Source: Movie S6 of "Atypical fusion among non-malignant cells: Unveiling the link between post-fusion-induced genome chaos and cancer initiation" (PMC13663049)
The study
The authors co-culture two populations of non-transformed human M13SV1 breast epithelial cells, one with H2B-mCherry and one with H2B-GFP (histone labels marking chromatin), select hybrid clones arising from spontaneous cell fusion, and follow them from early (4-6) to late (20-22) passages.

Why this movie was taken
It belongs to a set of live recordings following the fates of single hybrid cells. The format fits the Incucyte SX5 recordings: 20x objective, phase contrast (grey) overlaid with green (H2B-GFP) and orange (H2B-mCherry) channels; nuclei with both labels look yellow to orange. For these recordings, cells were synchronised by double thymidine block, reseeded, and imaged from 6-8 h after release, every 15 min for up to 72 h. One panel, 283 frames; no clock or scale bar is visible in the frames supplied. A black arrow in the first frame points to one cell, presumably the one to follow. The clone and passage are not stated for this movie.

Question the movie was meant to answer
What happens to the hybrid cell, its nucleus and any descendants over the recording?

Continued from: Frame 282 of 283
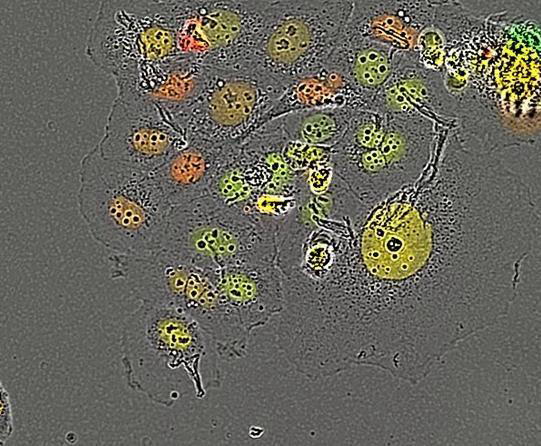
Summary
These hybrid breast epithelial cells, carrying chromatin with both H2B labels, follow very different fates in one dish. The arrowed cell divides between 0.75 and 1.5 h into two daughters with unequal nuclei. The smaller-nucleus daughter collapses by 13.5 h, probably dying. The larger migrates and spreads with one interphase nucleus to the end, about 69 h after birth, so growth and motility continue without visible division.

The touching neighbour divides at 8 h, and its daughters divide again at about 29 h. Three of the four resulting cells divide again after roughly 16 h, while the fourth takes about 24 h and spends 2 h in mitosis; the next mitoses follow after 14-16 h, near 62-65 h. Many divisions look bipolar, but one at 47.5 h was probably tripolar, and another at 67.75 h shows three lobes and leaves a trinucleate cell. Extra centrosomes inherited through fusion could explain both, although none are labelled. Cells elsewhere round up, vacuolate or fragment, and one cleaves after long rounding only for its products to die. From about 61 h mCherry-dominant cells crawl in from outside the field and join the island in an epithelial sheet.

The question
The arrowed hybrid divided once, into two mononucleate cells (frames 4-13). The daughter with the smaller nucleus probably died (from frame 54). The other, which the returning arrow marks at frames 15-17, never visibly divided, and its nucleus stayed single while growing (frames 49, 179, 245 and 282). The neighbour's lineage shows that division continued in the same dish, sometimes with multinucleate products.

The movie answers the question well for the arrowed cell's line, except that death has no specific marker. Debris hides parts of the island's lineage, including which cell gave rise to the trinucleate one. Arrest, a very long cycle and endoreplication cannot be separated, and clone and passage are unknown.

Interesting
1. The survivor's nucleus keeps enlarging, from about 1.5 times its sister's area at 9 h to about 1.7 times its own frame-179 area by frame 282, and nearly fourfold since 9 h. Growth is certain, though flattening contributes; endoreplication or senescence is a guess. In drug-treated breast cancer cells, exit from G2 followed by endocycling gives large mononucleate polyploid cells without mitosis [PMC12871375], which is the same appearance. EdU, DNA content, FUCCI and p21 or SA-β-gal would separate the possibilities.

2. The island's nuclei come to differ in H2B-GFP to H2B-mCherry ratio although the first four came from one cell. They match at 34 h, but by 44.5 h the two from one mother lean toward mCherry and their cousins do not, before any immigrant arrives. Unequal segregation or transgene silencing could cause this; the strongly mCherry-dominant nuclei seen later are immigrants and must not be counted. Continuous lineage tracking, FISH for each insertion site and single-cell sequencing would test it.

3. Abnormal mitosis does not necessarily end proliferation. A probable product of the tripolar division divides again at frame 254, apparently bipolarly. The trinucleate cell arises where the tripolar division's paired nuclei were last seen, so binucleate cells may re-enter mitosis and divide multipolarly, but its label ratio differs and I am unsure. The trinucleate cell is followed for only two hours. Centrin and tubulin reporters with a membrane label would show whether centrosomes cluster and whether one GFP-rich pair was a binucleate cell or one sister inside the other; longer imaging with p53 readouts would show whether multinucleate cells cycle.

